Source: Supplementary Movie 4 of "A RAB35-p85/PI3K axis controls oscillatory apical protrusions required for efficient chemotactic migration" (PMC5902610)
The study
The authors study the small GTPase RAB35 in cell migration and in circular dorsal ruffles (CDRs), ring-shaped, actin-rich structures on the upper surface of cells. They change RAB35 levels in cultured cells and film ruffles, cell edges and movement.

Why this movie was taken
It is part of the description of how ruffles and the cell edge behave over time. The cells are mouse embryonic fibroblasts (MEFs) carrying a doxycycline-inducible HA-tagged human RAB35 and expressing EGFP-LifeAct, which labels filamentous actin (shown in grey; brighter means more labelled actin). Left panel, -DOX: no doxycycline, RAB35 transgene not induced. Right panel, +DOX: doxycycline given to induce RAB35. No growth factor such as PDGF was added. Time-lapse fluorescence, one image every 30 s for 1 h; the printed clock appears to be hours:minutes. Scale bar 50 µm, drawn in the right panel.

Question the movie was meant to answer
How do actin structures and the cell edge behave over an hour with and without induced RAB35, and are ruffles and edge protrusions related in time?

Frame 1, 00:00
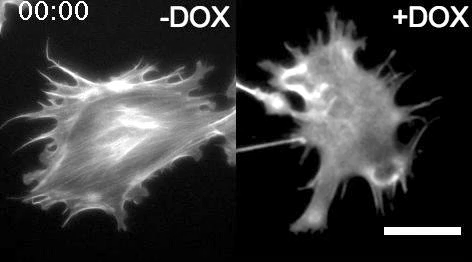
A fibroblast divides its actin between contractile bundles, which myosin II tensions between adhesions, and branched Arp2/3-nucleated networks, which push membrane out at the edge or lift it from the upper surface as ruffles. In a circular dorsal ruffle, that branched network forms a closed, travelling ring, usually after PDGF activates Rac and PI3-kinase signalling. RAB35, a GTPase of the plasma membrane and endosomal recycling, is known from other work to influence both membrane traffic and actin regulators. Here no growth factor is given, so the test is whether inducing RAB35 alone changes ruffling, and whether ruffles and edge protrusions are linked in time.

At the start, the uninduced cell is in a tensioned, adherent state: LifeAct marks parallel stress fibres across its body, and its edge bows inward between pointed, probably adhesive, extensions. The induced cell shows few distinct stress fibres; its F-actin is concentrated instead in thick, curved bands near one margin and a partial ring close to another, while spikes and a broad-ended process project from its periphery. These bands are probably ruffles already under way, but one frame cannot separate dorsal rings from folded edge lamellipodia, and one cell per condition cannot assign the difference to RAB35.

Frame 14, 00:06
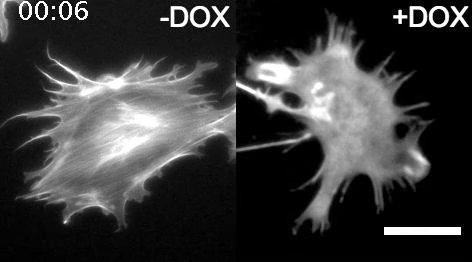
The induced cell is running at least two self-propagating actin waves, and the edge pushes out where they arrive. The thick bands near one margin resolve within a minute or so into a small ring, which moves out along a short protrusion and, by 00:03, sits as a closed ring near its tip, later stretching lengthwise. The partial ring on the opposite side closes by about 00:03, travels some 15–20 µm, and ends as a bright arc on a newly bulged lobe. Closed rings inside the outline favour circular dorsal ruffles over simple folded lamellipodia, although macropinocytic cups would look similar from above.

Such travel probably reflects Arp2/3 assembly ahead and disassembly behind, with Rac activity carried to the margin, but neither is measured here. Actin left behind breaks into compact patches, and the broad-ended process narrows, so protrusion is local.

The uninduced cell keeps its stress fibres; only small edge folds shift, suggesting stable adhesions and tension.

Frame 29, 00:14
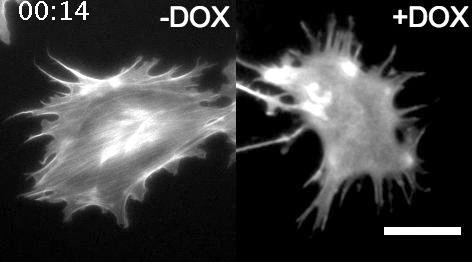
The induced cell is now in the retreat phase: its first two waves end, and the protrusions they reached withdraw. The ring near the protrusion tip closes into a solid patch by 00:08, and from about 00:10 this patch moves back toward the body as the tip thins to a strand, probably a retraction fibre still adhering. Closure like this can seal macropinosomes in other cells, but no vesicle is resolved. On the opposite side the arc vanishes by 00:08, and its smooth lobe shrinks to spikes. Losing the branched network probably lets membrane tension and contractility pull the edge back, supporting a link in time between ruffles and protrusion.

The cell can restart, though not every start succeeds: a focus at the lateral margin flares near 00:10 and fades within two minutes without a ring, while by 00:14 fresh foci appear at the base of the marginal spikes and by the former lobe. The inner patches left when the first band split hold their place, merge into a C and enlarge by roughly a third. Although they began as wave residue, actin must still be assembling there.

The uninduced cell keeps its stress fibres, with only small edge folds remodelling.

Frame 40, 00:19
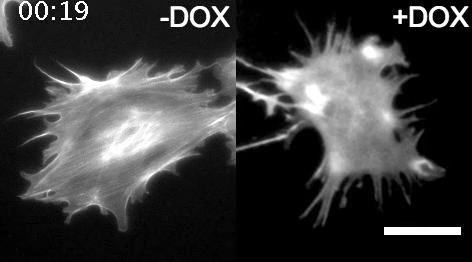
The induced cell begins a second round of ruffling, and both foci seen at 00:14 prove to be initiation sites. The focus at the base of the spikes opens within a minute into a ring about 14 µm from crest to crest. By 00:16 part of its actin front has reached the margin, and by 00:17 the edge there has bulged into a sheet with an F-actin-rich rim and a dimmer interior. The sheet's actin then collapses into a compact patch as the sheet becomes ragged by 00:19. Ring before protrusion fits a wave delivering branched-actin assembly to the edge.

At the former lobe, the focus brightens from 00:13 to 00:14, and a small protrusion emerges as it dims at 00:15–00:16; a clear ring stands on that protrusion only at 00:17–00:18. Actin assembly again leads the edge, so what it does not need is a completed ring. Reuse of this site suggests an excitable Rac–actin circuit recovering after a refractory period, though Rac is not imaged. The inner C-shaped assembly slowly compacts, and the neighbouring marginal patch fades.

The uninduced cell keeps its stress fibres and makes only a small blunt extension at one corner.

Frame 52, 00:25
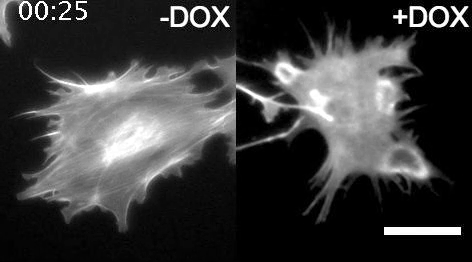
The induced cell is now at its busiest, with about five actin structures igniting, spreading or closing on separate schedules, so the excitability is local. A focus inside one lateral margin opens into a ring by 00:20, stretches to about 30 µm by 00:22, and pinches into two by 00:23. One daughter fades while the other lengthens again, more like a propagating front than a fixed contractile ring.

The link to protrusion depends on the site. At the lower corner near the long spikes, a ring closes to a solid patch by 00:23 and is gone by 00:24 with little edge advance, perhaps macropinocytic. The supposedly fading marginal patch reignites as a ring on a bulging protrusion. The former lobe's ring widens past 20 µm into the body, its dim interior implying sparse F-actin behind the front. The earlier sheet's patch flares, then disperses, yet its edge stays extended, so retreat is not immediate.

The inner assembly condenses beside a straight bundle aligned with a process, probably under tension. The uninduced cell keeps its stress fibres; one concave edge bundle brightens, suggesting contractility.

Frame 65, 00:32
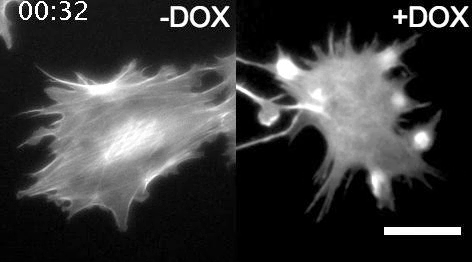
The induced cell's large wave splits, and each daughter front is followed by its own protrusion. The ring at the former lobe becomes irregular by 00:26, is indented by 00:27, and breaks by 00:29 as fronts reach two parts of the margin. One part bulges into a dim-centred lobe and the other into a blunt process; the actin then closes into small rings by 00:31 and compact patches by 00:32. The cortex between dims, consistent with disassembly and perhaps temporary refractoriness. Here the front precedes protrusion, but causation is untested.

The lateral-margin ring also draws out its edge, more slowly: the concave margin beside it fills in, reaching about 10 µm further by 00:28 than at 00:23, several minutes after the ring first opened. The ring then shrinks to a solid patch by 00:29 and is nearly gone by 00:30, a macropinosome-like closure with no visible vesicle, and most of this margin slips back a few micrometres, leaving a point. A focus returns there by 00:32, so recovery can be quick. The opposite protrusion's ring also closes, but its patch persists. The inner assembly shrinks, so it is not permanently maintained.

The uninduced cell keeps its stress fibres and bright concave bundle, adding only small peripheral sheets between spikes.

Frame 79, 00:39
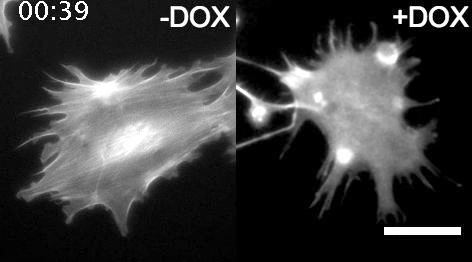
The induced cell ends one round of ruffling and begins another, and the spent protrusions fare differently. The patches on the two daughter protrusions last to 00:33 and are gone by 00:34. The lobe then shrinks to ragged spikes, while the blunt process lengthens until about 00:34, then narrows but stays extended with a splayed tip, probably held by adhesions. Loss of ruffle actin therefore does not by itself dictate retreat.

Near the base of the long spikes a focus flickers at 00:34, returns by 00:36 and becomes a dense patch about 12 µm wide by 00:39, with no ring or edge advance yet. Along the upper margin, an existing focus flares at 00:36; its actin then runs along the edge and the cell fills a notch there by 00:38, so a front can advance the edge without forming a ring. A new focus beside it opens as a ring on a bulge by 00:39. A weaker lateral focus dims without opening, perhaps subthreshold. On a thin process, a lobe's actin rim breaks into puncta that condense, possibly macropinocytic.

The uninduced cell still makes no rings, but its concave bundle condenses into a hub as pointed extensions remodel around it, probably through contractility and adhesion turnover; this margin is less stable than first suggested.

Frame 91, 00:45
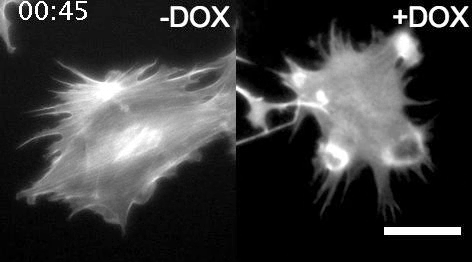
The induced cell carries its new round of ruffling through opening, travel and closure, with three sites at different stages and a fourth restarting. The dense patch near the long spikes opens within a minute into a ring about 17 by 22 µm, then hardly grows; it drifts to the margin and shrinks by 00:45 beside a small ragged edge advance. Fast opening followed by a stall suggests assembly soon limited by local inhibition or substrate, though neither is measured.

The upper ring precedes a protrusion that extends roughly 10 µm by 00:41. Its actin condenses by 00:43, shows a dim centre again at 00:44 and spreads by 00:45, perhaps a re-excitation.

The withdrawn lobe fires again: a focus at 00:40–00:41 becomes a front nearly 30 µm across by 00:45, without a clear new lobe yet. Relapse about seven minutes after its actin vanished supports a refractory cycle; on disc-shaped fibroblasts such rings recur at one site about every six minutes (PMC4289068). On the opposite protrusion, the patch left from 00:32 fades by 00:42, and a new focus appears there by 00:45. The inner assembly persists and elongates, so its shrinkage was not terminal.

The uninduced cell keeps its stress fibres and hub, makes no rings, and remodels only its peripheral folds and spikes.

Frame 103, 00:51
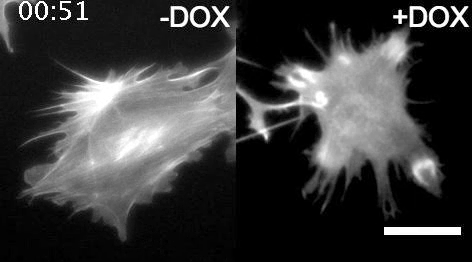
The induced cell turns its largest wave into a new protrusion, while a second ring burns out with little edge advance. The front at the former lobe stretches along the margin by 00:46–00:47, then gathers into a small ring at the corner by 00:48. Beneath it the cell pushes out a lobe roughly 15–20 µm long by 00:51, leaving a dimmer cortex behind, consistent with disassembly behind the front. Again the wave precedes protrusion.

Near the long spikes, the ring called shrinking at 00:45 instead re-expands to about 25 µm by 00:47 and collapses to a solid patch by 00:49, so its stall was temporary. A minute later the patch has loosened into a diffuse haze, while one neighbouring spike carries a small fan-shaped sheet. This slow spread and fast collapse resembles macropinosome closure, unproven here. The left upper focus opens as a ring on a bulging protrusion, while the spent upper protrusion dims and starts to withdraw, its tip back about 4 µm by 00:51. A new focus appears between them by 00:51.

The uninduced cell strengthens its contractile side: the hub's brightest area grows by about a third as bundles fan out from it, probably under rising tension. It also extends a smooth, ring-free sheet about 15 µm wide at one corner, so protrusion does not require a ring.

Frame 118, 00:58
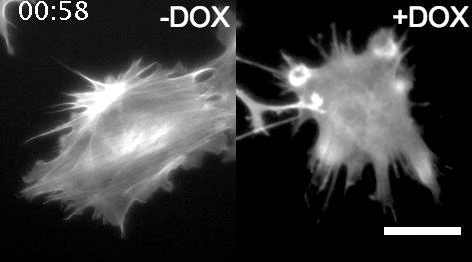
The induced cell lets its large wave die while other sites recover and fire, so ruffling continues without added growth factor. The new lobe's ring shrinks to a solid patch by 00:53; its actin then disperses and the lobe tapers but stays extended, probably still adherent. The spent upper protrusion keeps withdrawing toward its starting outline until a focus forms behind that margin at about 00:57; over the next minute the edge bulges and the focus opens into a bright partial ring. The focus slightly leads, while ring and bulge grow together.

Ignition does not guarantee a wave. The new upper focus vanishes by 00:53, and actin near the long spikes gathers into a dense patch by 00:55 but spreads diffusely by 00:58 without a ring, perhaps below threshold. The left upper ring instead closes and stays about 13 µm wide for some six minutes, suggesting assembly balances disassembly; fibroblast rings pinned at a cell boundary are similarly long-lived (PMC5481797). Another focus appears at the lateral margin by 00:58.

The uninduced cell keeps its fibres and hub; its new sheet roughens but keeps its area, again without rings, so a ring-free protrusion can last at least several minutes.

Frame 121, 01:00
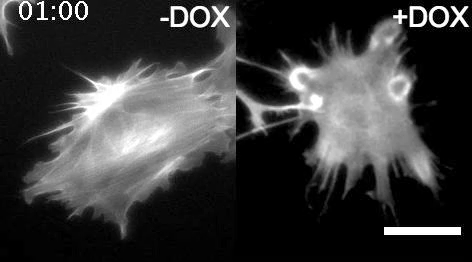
The induced cell ends the hour still igniting waves, so its ruffling cycle is not running down. The new lateral focus opens into a ring within about a minute and reaches roughly 14 by 17 µm by 01:00, without clear edge advance yet. This margin has fired before, which again fits local recovery of an excitable Rac–actin circuit.

The upper bulge extends about 5 µm further while the bright actin at its base breaks into two patches, leaving a dimmer rim around the lobe; protrusion therefore outlasts the peak of the partial ring. The long-lived left ring loses its body-facing side and becomes a bright crescent nearest the margin, so its balance of assembly and disassembly has become asymmetric. The inner assembly persists.

The uninduced cell keeps its fibres and hub, and has made no rings all hour. Induced RAB35 may favour ruffling without PDGF, but one cell per condition cannot establish that. Rings often precede protrusions, though neither strictly requires the other.

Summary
Fibroblasts divide their F-actin between contractile bundles and branched networks that push or fold the membrane. The uninduced cell stays mostly in the bundled state: LifeAct marks stress fibres throughout, and a concave edge bundle condenses into a hub by about 00:39 that strengthens and fans out bundles after 00:45, probably through myosin contractility. Its peripheral sheets form without rings.

The induced cell has few distinct stress fibres and ruffles repeatedly without added growth factor. Its first waves reach the margin by 00:06, and their protrusions withdraw by 00:14. From 00:14 to 00:25 foci open into rings at several sites on separate schedules. A large wave splits by 00:29 and its daughters condense by 00:32; the same region refires at 00:40–00:41 and produces a lobe by 00:51. New rings are still present at 01:00. The cell does not spread: its area stays within a few per cent, because protrusions at some sites are balanced by retreat at others. Per unit area its edge turns over about twice as fast as the visible edge of the uninduced cell. Foci that ignite, spread, collapse and recover suggest a locally excitable Rac–Arp2/3 circuit, although neither is imaged and bistable actin fronts can also explain such rings (PMC5481797). The rings resemble circular dorsal ruffles, but macropinocytic cups could look similar from above.

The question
The movie answers partly. The difference in behaviour is clear: rings recur all hour in the induced cell (00:19, 00:32, 00:51, 01:00) and never appear in the uninduced one. One cell per condition, already different at 00:00, cannot assign this to RAB35; doxycycline, expression level or cell shape could contribute, since disc-shaped fibroblasts can form rings without growth factor (PMC4289068). Companion movies from the same study point the same way: RAB35-expressing cells ruffle more than controls, and in another induced recording a ring forms inside the margin and then travels out with a protrusion.

Ruffles and protrusions are related in time. At six sites an actin focus or ring appears before most of the edge advance, by about half a minute to five minutes: 00:14 before 00:16, 00:14 before 00:15, 00:20 before 00:24, 00:38 before 00:39, 00:41 before 00:45, and 00:57 before 00:58. The coupling is not strict. One ring closes by 00:24 with no edge advance, a focus can lead the edge before any clear ring forms (00:14–00:16), and the uninduced cell extends a ring-free sheet by 00:51 that lasts to the end. Causation is untested.

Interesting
First, the same margins fire repeatedly, after gaps of about two minutes (00:30–00:32, a weak focus only) to seven (00:34–00:41). Local memory, perhaps from adhesions, curvature or RAB35-dependent recycling, could favour these sites. I am fairly sure of the reuse, unsure of its cause. Imaging RAB35 and PIP3 or active-Rac reporters together, then blocking PI3-kinase, would test it.

Second, several rings collapse to solid patches that vanish or disperse within about a minute (00:23–00:24, 00:29–00:30, 00:49–00:50). They may seal macropinosomes, but confidence is low because no vesicle is resolved. Fluorescent dextran uptake with three-dimensional imaging would decide.

Third, the induced cell's inner assembly begins as a residue of the first wave, is largest near 00:14, shrinks to a small spot by about 00:40 and partly recovers, mostly beside a straight bundle that continues into a process, while nearby rings come and go. It may be a tension-linked actin structure rather than a ruffle; confidence is moderate that it is distinct, low on its nature. Imaging myosin II and paxillin, cutting the bundle by laser and inhibiting Arp2/3 would help.

